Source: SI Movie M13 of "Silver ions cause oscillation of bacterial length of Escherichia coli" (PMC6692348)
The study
The authors use time-lapse microscopy to follow the shape and length of individual live Escherichia coli exposed to silver ions (60 µM, as silver nitrate), and compare them with bacteria kept without silver.

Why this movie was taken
It is a negative control, with no silver in the liquid medium or the agarose pad. The strain is K12 Δhns carrying a plasmid for H-NS fused to mEos3.2, but this is phase contrast, so no fluorescence is shown and bacteria appear dark on a grey background. Cells lie under a 1% agarose pad made with growth medium, at room temperature, 100X objective with autofocus. It is a single panel cropped around an individual bacterium from a larger drift-corrected movie; other cells may enter the crop. Acquisition was one frame every 8 s; whether this file keeps every frame is not stated. Pixel size was 160 nm, so 64 pixels would be about 10 µm if not rescaled. The black bar at top left appears to be a scale bar; its length is not given. No clock is printed.

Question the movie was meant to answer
How does the length of a single bacterium behave over time without silver?

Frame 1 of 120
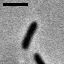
The central bacterium is an intact E. coli rod that is probably well into its cell cycle. It is evenly dense from pole to pole, with smooth sides and rounded ends, which fits a turgid cell full of protein, ribosomes and DNA, since dry mass is what makes it dark in phase contrast. It is about 4.5 times longer than wide, roughly 4.5 µm if the pixel size was not rescaled. A slight narrowing near mid-cell could be an early division site, but no clear septum is resolved. A second cell lies beyond one pole, with only its near end in view.

In E. coli generally, turgor stretches the envelope while MreB-guided synthases insert new peptidoglycan along the side wall, so the rod lengthens at nearly constant width. The poles stay largely inert. FtsZ later directs septum building at mid-cell. The missing H-NS, a nucleoid-organizing protein, is supplied here as a plasmid-borne fusion, which this movie does not show.

The pad supplies nutrients and no silver, so the control asks whether the cell lengthens steadily, stalls or shortens on its own. At room temperature growth should be slow, probably a modest gain over about 16 minutes if every 8 s frame was kept. One frame cannot show whether this cell is growing.

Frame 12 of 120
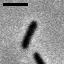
The bacterium holds its length, near 4.6 µm at the assumed scale, over this interval, about 90 s if every 8 s frame was kept, so it shows neither a measurable gain nor a spontaneous shortening. Both of its poles and the neighbour's near pole shift slightly the same way, so most of the movement is residual drift rather than growth at one end. The neighbour's tip also ends about 0.1 µm further along its own axis, close to the limit of what can be seen.

An unchanged outline does not mean the wall is idle. If this cell doubles in roughly 1.5 to 2.5 hours, a guess for room temperature, side-wall insertion would add only about 1% in this time, a few hundredths of a micrometre. The steady width and darkness do argue against a large loss of turgor or of cell contents.

The cell keeps a shallow waist near mid-cell, about 0.1 µm narrower than the two halves beside it. It looks variable from frame to frame because of noise, but it persists on average. It could be an early division site or simply this cell's shape; no septum is seen.

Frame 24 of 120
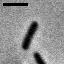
The bacterium has probably begun to lengthen: averaged over neighbouring frames it is about 0.05 µm longer than before, near 4.62 µm about 3 minutes into the control if every 8 s frame was kept. Any single frame flickers by nearly as much, because small focus changes blur the poles, so the gain shows only on averaging. It is what side-wall synthesis at the guessed rate should add, so slow growth now looks likelier than a pause.

The cytoplasm stays dark right up to both rounded poles, with no pale gap at either end. Strong water loss would probably pull the inner membrane away from the wall there (plasmolysis), so the cell seems to be holding its volume, although a small retraction would be missed at this resolution. No septum forms. The neighbour's tip keeps its shape and density but advances about 0.13 µm relative to the central cell, through growth, sliding or both.

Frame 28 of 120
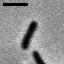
The bacterium keeps its length within the limits of measurement over this short interval, about 32 s if every 8 s frame was kept, so it undergoes no rapid contraction or swelling. At the guessed doubling rate, wall synthesis would add only about 0.3%, or 10 to 20 nm, so this interval alone cannot separate slow growth from a pause.

The neighbour is what changes. Its tip advances about 0.15 to 0.2 µm toward the central cell and the gap between the two poles closes by about 0.1 µm, beyond the drift that both cells share. A tip can move this fast through elongation only if much growing cell length pushes behind it, so sliding or pushing from out of view is probable. In E. coli microcolonies under agarose, cells that show no motility still move because proliferating neighbours push them (PMC4208374).

The central rod stays dark and nearly uniform in density. The mottling inside it changes from frame to frame, so it does not show the nucleoid reorganizing or the cytoplasm retracting.

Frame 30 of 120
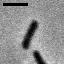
The bacterium keeps its size and density over this interval, about 16 s if every 8 s frame was kept, so its water balance with the pad appears steady. In other work on E. coli, a sudden osmotic upshift draws water out within seconds, well before wall synthesis could change the length. A large loss of that kind should therefore show even in so short a time, and none does: the cytoplasm still reaches both poles and the width is steady.

The rod's far pole, away from the neighbour, looks slightly extended, by less than one original pixel. Slow growth should add only 5 to 10 nm here, so the change is best read as blur at the pole. Both cells also shift together by about a pixel, again consistent with drift. A paler band between mid-cell and the pole near the neighbour is faint and absent just before, so it is not evidence of a septum.

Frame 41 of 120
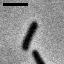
The central bacterium is elongating slowly. Over this interval, about 90 s if every 8 s frame was kept, it gains about 0.05 µm, within its frame-to-frame flicker, but its averaged length of about 4.70 µm is now roughly 0.13 µm above the start, which flicker does not explain. Side-wall growth at the guessed rate would add about 1% here, in agreement. The cytoplasm stays dark to both poles and there is no shrinkage about 5 minutes into the control.

The neighbour's tip advances about 0.2 to 0.3 µm relative to the central cell, roughly along its own axis and much faster than the central cell lengthens. Elongation would drive it that way, but this seems too much for one cell at the same growth rate, so sliding under the agarose or a push from cells out of view probably contributes.

The central rod is slightly bowed. The bend is under 0.1 µm deep and barely resolvable in one frame, but it has the same direction in every frame so far, so it is probably this cell's real shape.

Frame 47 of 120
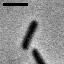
The bacterium keeps its rod shape and goes on lengthening slowly, to about 4.73 µm. Over this interval, about 48 s if every 8 s frame was kept, the gain of 0.02 to 0.03 µm lies inside the blur of its poles and equals what wall insertion at the guessed doubling time would add. Over the roughly 6 minutes since the start it has gained about 0.17 µm, enough to count as growth.

The cell looks nearly straight here, but its shallow bow is still present on average, so the straightening is noise rather than a change in the wall.

Both cells shift the same way by up to about 0.15 µm, which is drift. Beyond that the neighbour's tip advances only about 0.04 µm, close to its noise, so its approach has slowed. Whatever moves it is not perfectly steady, which fits pushing or sliding against friction under the agarose better than elongation alone.

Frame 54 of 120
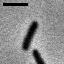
The bacterium continues to elongate slowly. It gains about 0.03 to 0.05 µm over about 56 s if every 8 s frame was kept, which is hardly more than its flicker, but its averaged length of about 4.76 µm is 0.2 µm above the start. Its two poles mostly move the same way by drift. Side-wall synthesis at the guessed doubling time would add 20 to 30 nm here, close to what is seen.

The steady shape and the dark cytoplasm reaching both poles suggest that turgor and cell contents are maintained about 7 minutes into the control. The middle of the rod is slightly paler and narrower than its far half. Single frames vary, but the shallow waist is lasting; it could be a division site in preparation or simply the cell's shape, and no septum is seen.

The neighbour's tip shifts with the central cell and also advances about 0.06 µm further along its axis, so its approach is slow here but has not stopped.

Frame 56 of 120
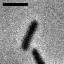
The bacterium keeps its length over this interval, about 16 s if every 8 s frame was kept: it measures about 4.78 µm at both ends of it. Both of its poles and the neighbour's pole shift the same way by less than about 0.1 µm, which is drift. Side-wall synthesis at the guessed rate would add only 5 to 10 nm, so slow growth may continue unseen.

The rod's edges and poles soften slightly at the end, which a small focus change explains. Rapid water uptake or loss would change length or width within seconds, and neither changes measurably, so the cell's water balance appears steady. The cell shows no shrinkage, no retraction of cytoplasm from the poles and no septum.

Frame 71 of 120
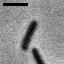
The bacterium lengthens by about 0.07 µm over this interval, about 2 minutes if every 8 s frame was kept, to roughly 4.85 µm. Wall synthesis at the guessed doubling time would add 40 to 70 nm, so the gain matches ordinary slow growth. After about 9 minutes the total gain is nearly 0.3 µm, well beyond the blur of the poles, so the cell is growing rather than pausing.

The cell looks clearly bowed here and paler in the half toward the neighbour. The shallow bow has been present throughout and is probably real shape. The paling varies strongly between frames, which points to focus, uneven contact with the pad or the neighbour's phase halo rather than to lost contents. No septum forms.

The neighbour's tip advances about 0.12 to 0.14 µm along its own axis relative to the central cell, so it is still moving slowly forward and now lies beside the central cell's pole rather than beyond it.

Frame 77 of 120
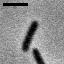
The bacterium keeps its rod shape and contents and is longer by about 0.06 to 0.1 µm over this interval, about 48 s if every 8 s frame was kept. At the guessed doubling time, side-wall insertion would add only 20 to 30 nm, so part of this gain is probably flicker at the poles. Both poles and the neighbour also move the same way at the end, which is drift.

The rod now averages about 4.90 µm at the assumed scale, against 4.56 µm at the start measured in the same way. That is slow elongation of about 7% accumulated over 10 minutes, larger than the uncertainty of the blurred poles.

The cell is dark from pole to pole again, so the paler half in the previous frame was not a lasting change in the cytoplasm; its slight bow remains. It shows no shrinkage and no septum.

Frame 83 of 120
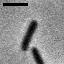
The bacterium keeps its shape and contents and measures about 4.92 µm, a gain of only a few hundredths of a micrometre over this interval, about 48 s if every 8 s frame was kept. Both of its poles and the neighbour's pole move the same way by about 0.13 µm, which is drift, not growth from one pole.

Side-wall synthesis at the guessed rate would add 20 to 30 nm, so this interval alone does not resolve growth. It fits the slow elongation already established: the cell is about 0.35 µm longer than at the start, and that gain is holding.

The neighbour's tip advances a further 0.07 to 0.09 µm along its axis beyond the shared drift. The dark cytoplasm of the central cell still reaches both poles about 11 minutes into the control, so it probably keeps its turgor. It shows no shrinkage and no septum.

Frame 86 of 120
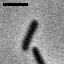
The bacterium keeps its length, width and contents over this interval, about 24 s if every 8 s frame was kept. Side-wall synthesis at the guessed rate would add only 10 to 15 nm, below what can be seen. Both of its poles and the neighbour's pole shift sideways together by about 0.1 µm, which is residual drift; beyond it the neighbour's tip advances about 0.06 to 0.07 µm along its own axis.

The rod is about 4.94 µm long at the assumed scale, nearly 0.4 µm more than at the start, and it keeps that gain, as expected of growth rather than of a passing focus change.

The cytoplasm stays dark to both rounded poles, which argues against a large loss of water or contents about 11 minutes into the control. A slight bow persists, most visible near the pole beside the neighbour; it is too shallow here to tell curved wall from pressure by the pad. No septum is visible.

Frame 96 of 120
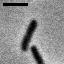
The bacterium is elongating slowly: over this interval, about 80 s if every 8 s frame was kept, its averaged length rises by about 0.05 µm to roughly 5.0 µm at the assumed scale. Side-wall insertion at the guessed rate would supply 30 to 50 nm, so growth alone can explain it. Since the start the two poles have moved apart by more than 0.4 µm, which shared drift cannot cause.

The cytoplasm stays dark to both poles, as expected if turgor is maintained while new wall is inserted along the sides. The rod looks a few per cent narrower than at the start, but so does the neighbour, so imaging rather than shrinkage probably explains most of that. No septum forms, and the cell does not shorten nearly 13 minutes into the control.

The neighbour's tip advances about 0.2 µm along its own axis, faster again than in the middle of the movie, through growth, sliding, pushing or a mixture; its far end is out of view, so these cannot be separated.

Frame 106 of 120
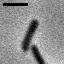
The bacterium goes on elongating, to an average of about 5.05 µm some 14 minutes into the control if every 8 s frame was kept. Over these roughly 80 s the averaged gain is about 0.05 µm or a little more, close to the 30 to 50 nm that side-wall insertion at the guessed rate would add. The last frame alone reads slightly shorter because its near pole is blurred, so that is not shrinkage.

Both of its poles and the neighbour's pole end up shifted sideways together by about 0.14 µm, which is drift. The neighbour's tip ends about 0.06 µm further along its own axis, so its advance continues, more slowly than just before.

The rod looks paler toward the neighbour at the end, and the neighbour's tip softens too. A change shared by both cells points to focus rather than lost cytoplasm. No septum forms.

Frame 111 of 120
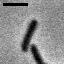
The bacterium keeps its shape and contents and now averages about 5.10 µm, a few hundredths of a micrometre more than before over about 40 s if every 8 s frame was kept. The difference from the previous blurred frame is larger, about 0.1 µm, but most of that is the near pole coming back into focus; side-wall insertion at the guessed rate would add only 15 to 25 nm. Both cells also shift sideways together by about 0.1 µm, which is drift rather than growth.

The half of the rod facing the neighbour, paler in the previous frame, darkens within one frame and then goes on fluctuating. Lost protein or ribosomes could not be replaced in seconds, so this supports the focus explanation and suggests the envelope remains intact. The cytoplasm still reaches both poles nearly 15 minutes into the control, with no shortening and no septum.

The neighbour's tip advances about 0.14 µm along its axis relative to the central cell, so it is still moving forward alongside it.

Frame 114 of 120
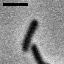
The bacterium keeps its rod shape and averages about 5.13 µm over this interval, about 24 s if every 8 s frame was kept. Its pole beside the neighbour reaches about 0.1 µm further just before the end, then returns within one frame. Neither wall synthesis, at a guessed 10 to 15 nm over this time, nor real shrinkage is needed to explain that; blur at the pole is enough. Both cells shift sideways together by about 0.1 µm, which is drift.

The half of the rod facing the neighbour looks slightly paler again. Because such paling has reversed within seconds before, it is more likely focus, contact with the pad or the neighbour's phase halo than loss of water or contents. The cytoplasm still reaches both poles about 15 minutes into the control, with no septum and no lasting shortening.

A second dark body, probably another bacterium, begins to enter view beside the neighbour's shaft while the neighbour's tip creeps forward by a few hundredths of a micrometre. The neighbour may therefore belong to a crowded group whose growth pushes it, though the crop does not show this.

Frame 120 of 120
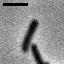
The bacterium ends the control as an intact rod that has not shortened, about 5.14 µm long at the assumed scale. Over these last 48 s (if every 8 s frame was kept), its averaged length hardly changes, since side-wall growth at the guessed rate would add only 20 to 30 nm and the poles are blurred. Its paler half darkens again within about 16 s, then softens slightly, which supports focus or pad contact over loss of contents.

The neighbour's tip ends softened and pale-edged. Cytoplasm retracting from the pole could look like this, but the tip was as soft in the frame before and at times earlier, so blur is likelier. The second body beside the neighbour widens as it enters the field.

Over about 16 minutes the cell has lengthened from 4.56 to 5.14 µm, about 0.57 µm or 12 to 13%, near the top of the 0.3 to 0.6 µm that the guessed doubling time predicts. If growth was exponential, it would double in about 1.4 hours. A shallow waist remains at mid-cell, but no septum formed. Without silver, this cell grew steadily and showed no lasting contraction.

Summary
The central *E. coli* cell grew slowly throughout this silver-free control. In E. coli generally, turgor stretches the envelope while MreB-guided synthases add peptidoglycan along the side wall, and the polar caps stay inert (PMC8042023). Averaged over neighbouring frames, this cell measures about 4.56 µm at the start, 4.65 µm at 4 minutes, 4.85 µm at 9 minutes, 5.0 µm at 13 minutes and 5.14 µm at 16 minutes (assuming 160 nm pixels and every 8 s frame kept). Single frames scatter by about 0.04 µm, so most short intervals show little, but the total gain is far larger. The cytoplasm stays dark toward both poles apart from slight, fluctuating paling. The rod looks 5 to 10% narrower by the end, but so does the neighbour, so imaging probably explains most of that. No septum is resolved, so turgor and contents were probably maintained.

The neighbour's tip advanced about 1.5 µm, from beyond the central cell's pole to beside it. It slowed in the middle of the movie but did not stop.

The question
Without silver, this bacterium lengthens gradually, by about 0.57 µm or 12 to 13% over 16 minutes, with no lasting shortening. The mean rate is about 40 nm per minute. If growth was exponential, it would double in about 1.4 hours, slightly faster than the guessed range. In other work, another E. coli strain in rich broth at 20 °C doubled in about 1.3 hours (PMC4057180), so this is ordinary growth for room temperature. Elongation seems slower in the first 5 minutes, near 27 nm per minute, than later, near 43. That could be recovery from being mounted under the pad, but this is a guess.

The movie answers clearly for the direction of change in this one cell, and less firmly for its absolute rate, because frame spacing and scale are assumed and focus varies. It cannot show how typical the cell is, and it says nothing by itself about silver.

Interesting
1. The neighbour's tip advances about 100 nm per minute while the central cell's midpoint hardly moves. The advance is confident; its cause is not. At the central cell's relative growth rate, elongation alone would need roughly 12 µm of cell behind the tip, anchored at its far end. Sliding, or a push from growing cells behind it, is therefore likely; non-motile E. coli under agarose are known to push one another as they proliferate (PMC4208374). Another dark body enters view beside the neighbour over the last minute or so, which fits a crowded group. The uncropped movie, tracking both of the neighbour's poles, would decide.

2. The central cell's two poles move apart by nearly equal amounts, about 0.3 µm each. This fits growth spread along the side wall, but a central growth zone would look the same (good confidence in the symmetry, low in the mechanism). Pulse labelling with fluorescent D-amino acids would locate synthesis.

3. A shallow waist, about 0.1 µm narrower than the halves beside it, persists near mid-cell, and the rod keeps a slight bow of about 0.08 µm. The waist does not clearly deepen. It could mark a division site in preparation, since E. coli holds a Z ring at mid-cell well before it constricts (PMC9426451), or it could be this cell's shape (low confidence). FtsZ imaging and a longer movie would test this.

